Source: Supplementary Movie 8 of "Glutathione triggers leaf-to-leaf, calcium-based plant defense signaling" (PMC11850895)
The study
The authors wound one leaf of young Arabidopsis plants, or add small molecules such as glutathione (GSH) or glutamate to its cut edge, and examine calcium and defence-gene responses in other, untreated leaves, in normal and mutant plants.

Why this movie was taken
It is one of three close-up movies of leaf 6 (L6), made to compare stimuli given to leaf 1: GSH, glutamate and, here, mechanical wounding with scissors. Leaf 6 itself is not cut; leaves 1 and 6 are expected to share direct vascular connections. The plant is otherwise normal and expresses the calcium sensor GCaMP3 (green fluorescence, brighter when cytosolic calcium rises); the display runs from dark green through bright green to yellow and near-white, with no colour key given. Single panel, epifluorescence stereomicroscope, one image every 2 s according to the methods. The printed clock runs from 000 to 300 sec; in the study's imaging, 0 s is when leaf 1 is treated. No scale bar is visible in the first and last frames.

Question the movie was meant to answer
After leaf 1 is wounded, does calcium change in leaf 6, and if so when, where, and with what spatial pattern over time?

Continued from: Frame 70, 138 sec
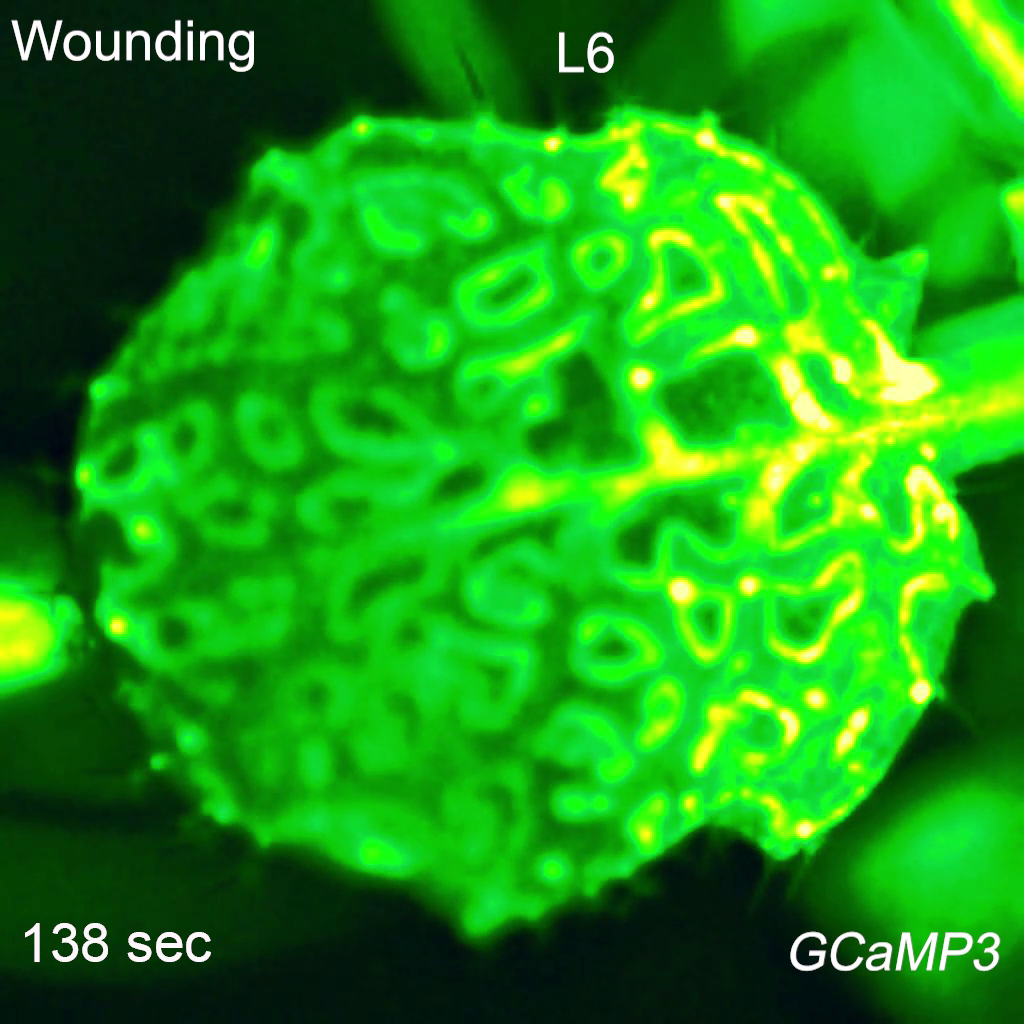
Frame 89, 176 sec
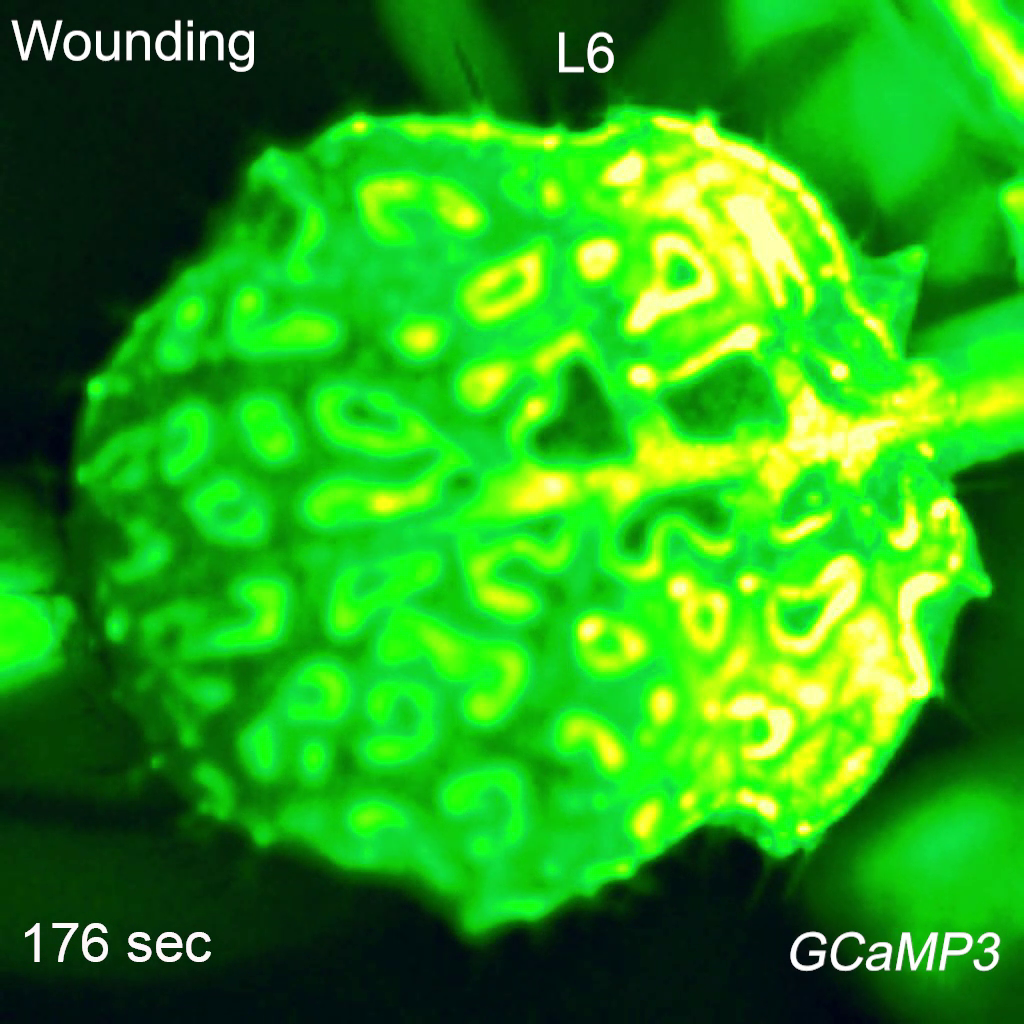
Mesophyll cells now mount a second, slower calcium rise, with distal vein tracks following weakly. GCaMP3 rises from about 140-144 s in the rings around the islands, which thicken and often close inward into solid patches, and it is still climbing at 176 s. Most distal vein tracks brighten only a little and remain darker than the islands. Both basal halves climb most, and there vein-side tissue that had dimmed also regains calcium, nearly saturating after 164 s. Surrounding leaves hold steady or, beyond the tip, fade, so this is not a general brightness shift.

The clearance I described at 138 s was therefore partial and brief at the base. Tens of seconds to cross an island fits glutamate or another messenger diffusing through the wall space and opening GLRs. In other work on seedlings, this slow wave out of veins behaved like amino-acid diffusion and did not need open plasmodesmata or the oxidase RBOHD (PMC9586480). Scattered vein light cannot explain islands brighter than their veins.

The spread is incomplete. Two large islands beside the basal midvein remain dark, perhaps from distance or low responsiveness, while the extreme tip, its marginal foci and some tissue beside the petiole are already dimming.

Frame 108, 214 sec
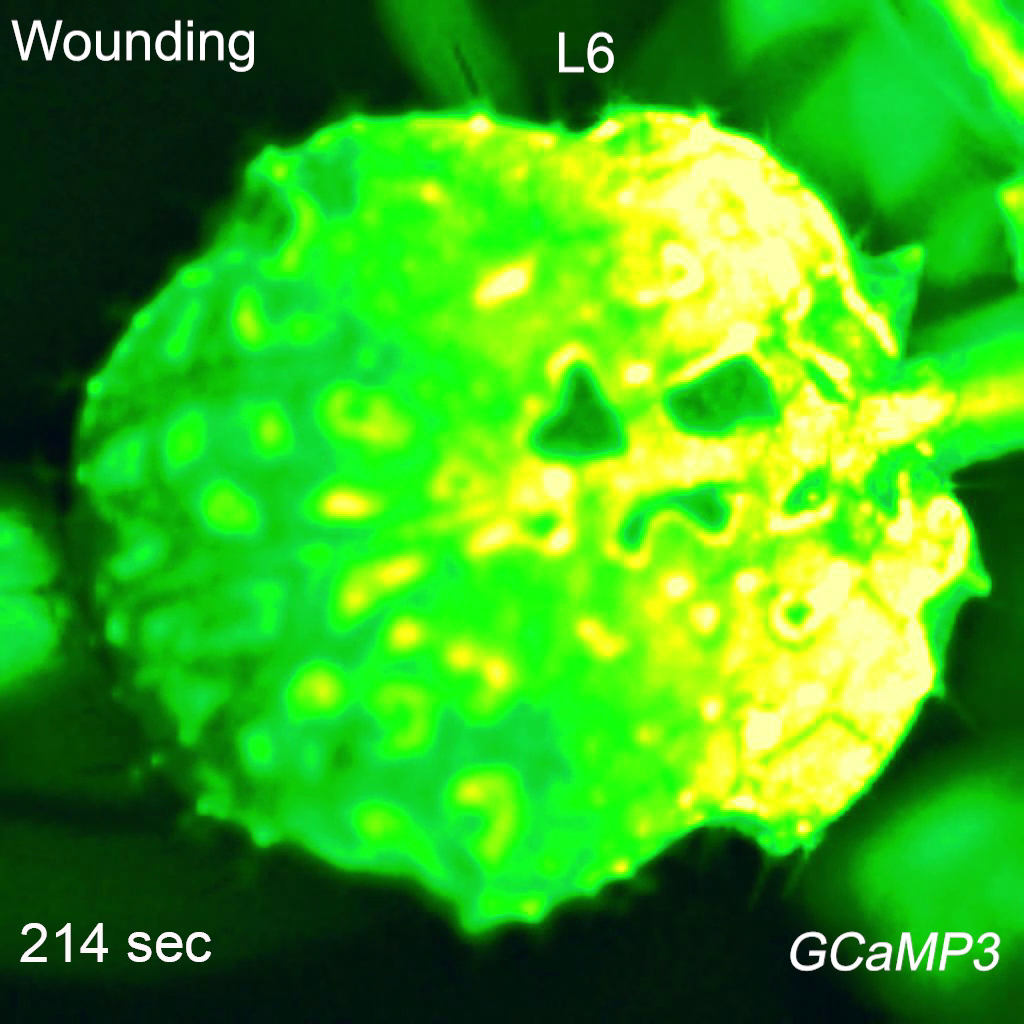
Calcium keeps rising in tissue that had already recovered, so leaf 6 is moving from a pattern of islands and veins to a sustained, blade-wide response strongest at the base. GCaMP3 climbs without a pause through the basal and middle blade until about 208 s, then nearly levels off; the distal blade gains much less. The dim bands around veins fill in and many mesophyll rings close, although a few islands near the tip are already fading.

My 176 s picture of bright mesophyll between quieter distal vein tracks was therefore only a stage in one continuing rise. The base-to-tip gradient suggests continued vascular input, perhaps glutamate reopening recovered GLR channels, though slower clearance or more sensor in young basal cells could contribute. In one basal half, thin vein tracks stay dimmer than the mesophyll around them.

The dark islands beside the basal midvein keep sharp edges, but the two largest have lost nearly half their area since 176 s. That slow inward advance suggests their cells are late, probably waiting for a diffusing messenger, rather than simply unresponsive. The sharp edges argue against scattered light causing the rise.

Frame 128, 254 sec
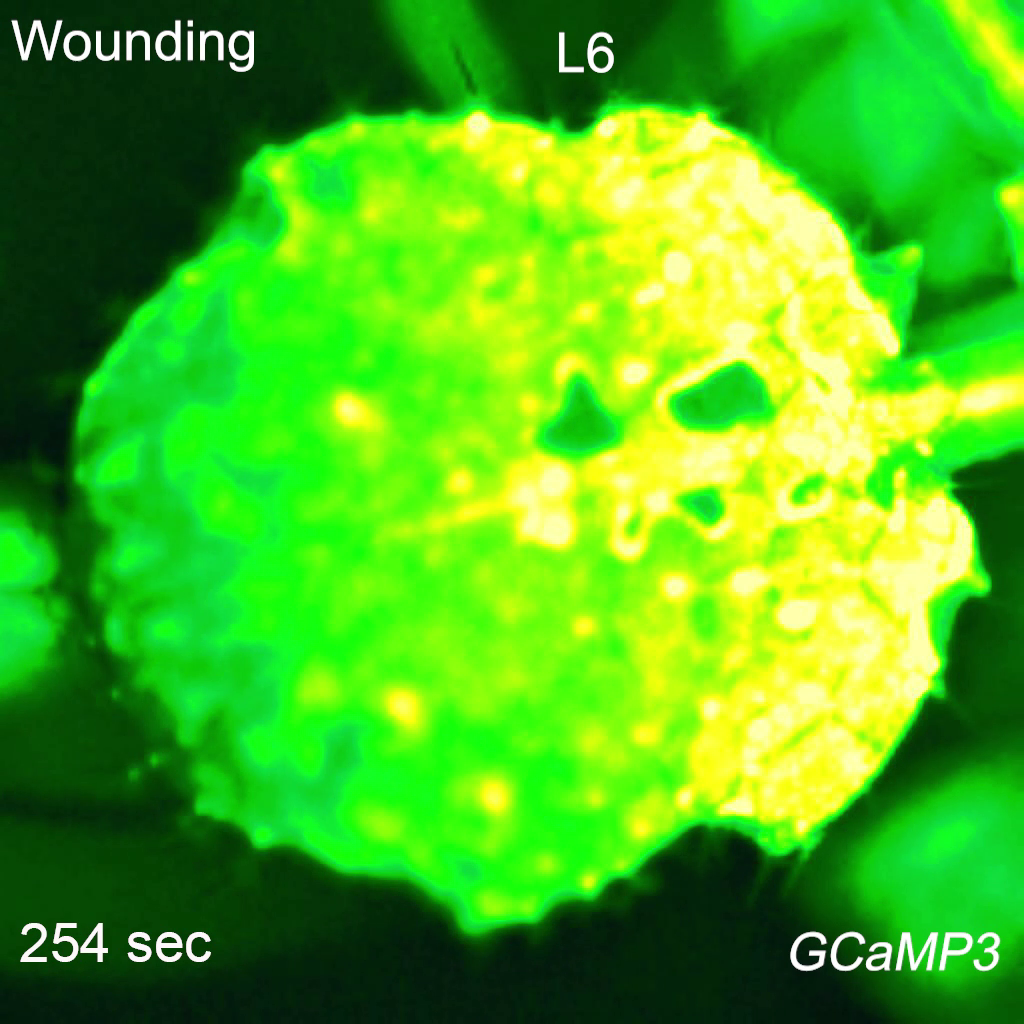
The blade-wide calcium response has now passed its peak at the base, while the mesophyll response finishes locally elsewhere. The whole image brightens abruptly at 234-236 and 238-240 s, but neighbouring leaves and tissue-free background step up with it, so this is a shift in illumination or display, not a calcium wave running toward the tip. Apart from that shift, GCaMP3 holds in the basal halves until about 236 s and then declines, the central blade beside the midvein eases, and the distal half gains only slightly as dim bands around veins fill in. The extreme tip still lags.

Pumps are probably overtaking channel entry first where calcium rose earliest and highest. The distal gain fits a messenger still diffusing slowly out of veins or relayed between neighbouring cells. Tissue along the basal midvein rises until about 240 s, later than the basal halves, consistent with late or continued vascular input there.

Individual mesophyll islands keep their own timing. Some C-shaped responses close inward to compact spots, while other bright islands fade as tissue around them rises. The dark islands beside the midvein go on shrinking: the curved one partly closes, the triangular one loses about a third of its area, and the largest more than half. These cells are therefore late rather than unresponsive.

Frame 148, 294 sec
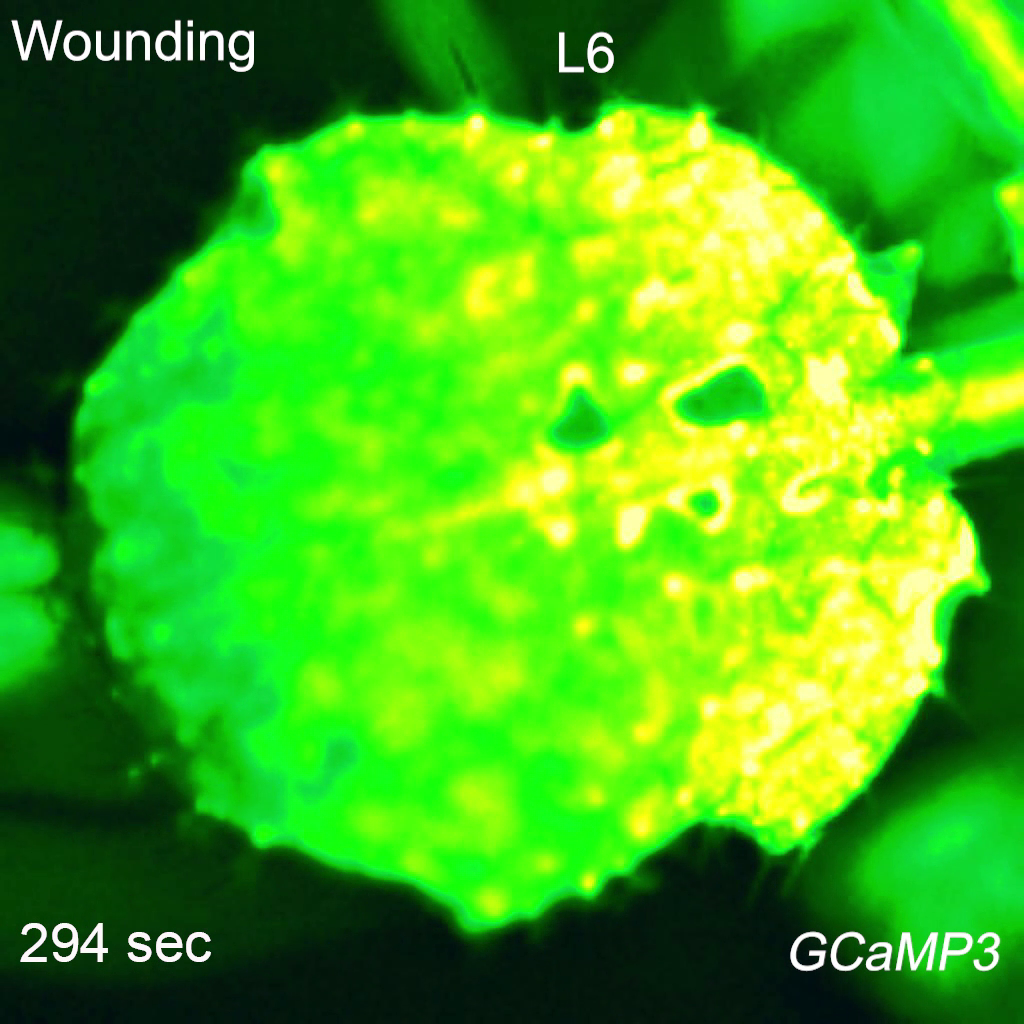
Leaf 6 is now in a slow redistribution, with calcium well above rest almost five minutes into the recording: the centre recovers while the distal half still gains. The near-white signal over the base drops mainly in one step at 264-266 s, which also dims the neighbouring leaves and background and so is not calcium clearance. Apart from that step, GCaMP3 in the basal halves is almost level after its earlier decline, tissue along the midvein and central blade falls gently, and the outer middle blade, distal half and extreme tip keep creeping upward, although the tip stays lowest.

Pumping probably exceeds entry near the midvein as vascular input weakens, while a messenger still diffuses or is relayed through the distal mesophyll. Sensor bleaching cannot explain changes in opposite directions. Compact mesophyll spots in the distal blade fade by about 274 s, while broader, diffuse patches brighten nearby, so local groups of cells still respond and recover on their own schedules.

Beside the midvein, one C-shaped response closes into a solid spot, and the smallest dark island shrinks inside a bright ring. The two largest islands also dim less at their cores as signal creeps inward. This fits slow relay through the wall space, though some gain in the cores may be light scattered from bright neighbours.

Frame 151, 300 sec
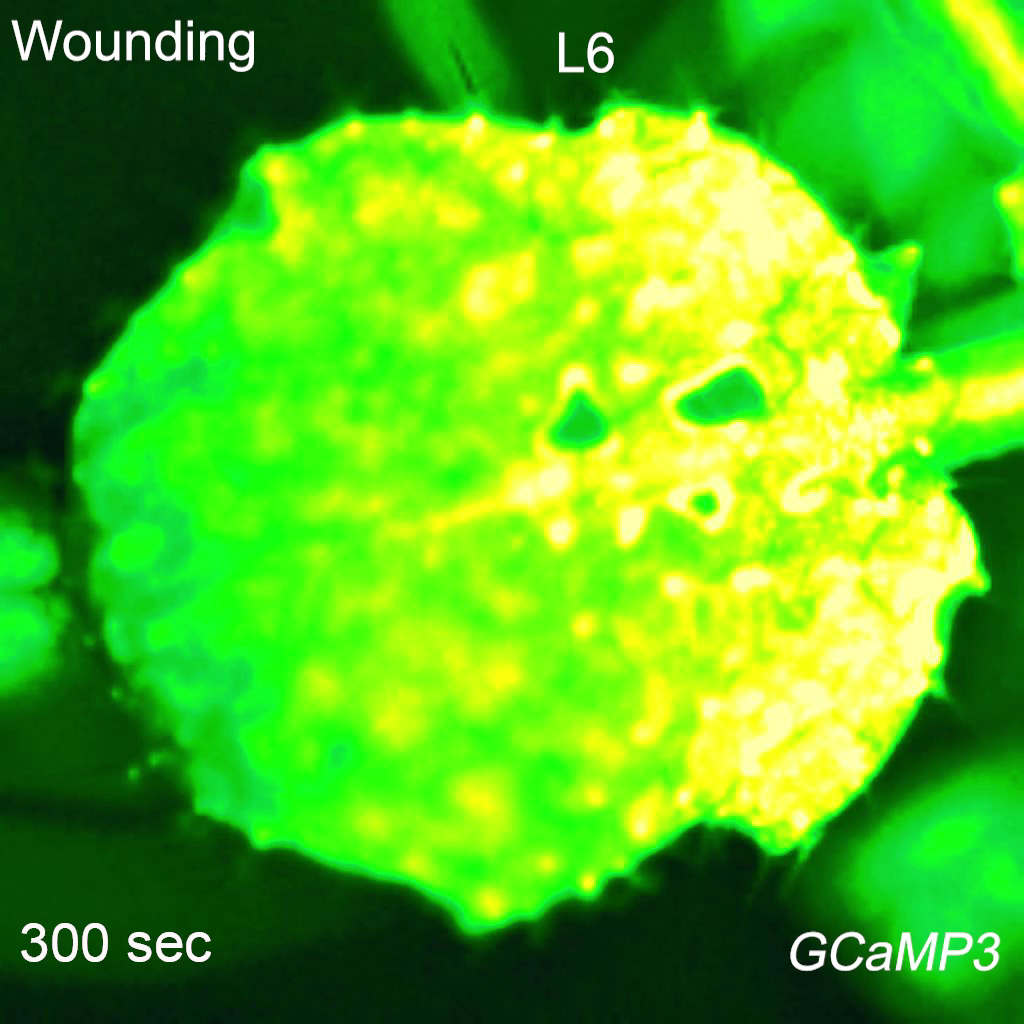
Leaf 6 ends the recording with calcium still raised across most of the blade, and these last seconds show no new wave. GCaMP3 brightens between 294 and 296 s, then hardly changes. The jump occurs at once in the base, tip, petiole, dark islands, neighbouring leaves and tissue-free background, with the pattern intact, so it is a shift in illumination or display rather than synchronized calcium entry. Apart from it, every part of the leaf is essentially unchanged to 300 s.

The near-white signal returning to the base therefore does not undo the slow basal and central recovery I described earlier, and the apparent tipward gain and narrowing of dark patches in these seconds are not evidence of spread.

The lasting pattern is still informative. The base remains highest, though past its peak, and the extreme tip lowest, while the two largest islands beside the midvein are reduced but distinct. Calcium entry and pumping are probably near balance, perhaps with a lingering messenger such as glutamate holding some channels open. The movie ends before baseline returns, so it cannot give the response's full duration.

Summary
Leaf 6 received a long-distance signal through its veins and turned it into staged calcium responses. Distal patches were already growing from about 4-26 s around a bright marginal streak, strengthened after a jolt at 34-36 s, and had largely faded by 64 s. From 64-66 s calcium rose along the petiole and midvein, reaching the distal midvein by 76 s. Outer vein loops at the base flared from 78 s. The strong signal ran inward toward the midvein there and outward toward the tip, and by 100 s nearly the whole network was saturated around dark mesophyll islands.

Such reach suggests fast vascular delivery, then local amplification, probably through glutamate receptor-like channels; glutamate, glutathione and pressure are candidate triggers. Vein cells cleared much of their calcium by 138 s, presumably by pumping. Neighbouring mesophyll and then vein-side tissue rose continuously from about 140 to 208 s, most at the base, consistent with slow spread through the wall space (PMC9586480). The base declined from about 236 s while the distal half crept upward. Abrupt brightness jumps at 234-240, 264-266 and 294-296 s affect the whole field and are not calcium events. Calcium remained high at 300 s, with two shrinking dark islands.

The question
Calcium does change in uncut leaf 6, but the movie answers the question only partly. The pattern is clear: petiole and midvein first (64-76 s), outer basal veins and then the whole network next (78-100 s), mesophyll afterwards (from 140 s), then a sustained base-high response. The 76, 88, 100, 176, 214 and 300 s frames show these main stages.

Latency and cause are less certain. The cut is off-screen, but the jolt probably marks it: the study's two other wounding movies each have one jolt at 30-42 s, followed roughly 30-40 s later by the midvein signal. The delay here would then be about 30 s, not 64 s, and the earliest distal patches would precede the wound. No unwounded control is shown and the carrier is not measured. In the study's movie of *pad2-1*, a mutant in the first enzyme of glutathione synthesis (PMC9190975), veins respond weakly and the later mesophyll rise is not evident, which hints that glutathione helps amplification; that is one plant. Saturation hides true peaks.

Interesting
1. Vein-side tissue fires, recovers and rises again within about two minutes. This could mean renewed vascular input after channels recover, or relay back from mesophyll. I am confident of the two rises, unsure of the cause. Cutting the petiole at about 140 s, with an equally handled early-cut control, would test whether continued input is needed.

2. A faint signal runs out from the midvein, but the strong basal flare starts in outer vein loops and runs back inward. The order is clear, the cause is not. It could reflect two messengers, since GSH in its companion movie lights the outer network and leaves the midvein dark, or separate strands supplying the margin. Wounding *pad2-1* plants with and without added GSH, and tracing petiole strands with dye, would separate these.

3. Distal patches rise before any visible petiole signal, and strengthen after the jolt. The first rise was probably spontaneous or from handling; the stronger one may be touch or a fast pressure signal, with low confidence in either. Sham handling, a synchronized view of the cut and leaf-thickness recording could distinguish them, with *glr3.3 glr3.6* mutants testing channel dependence.

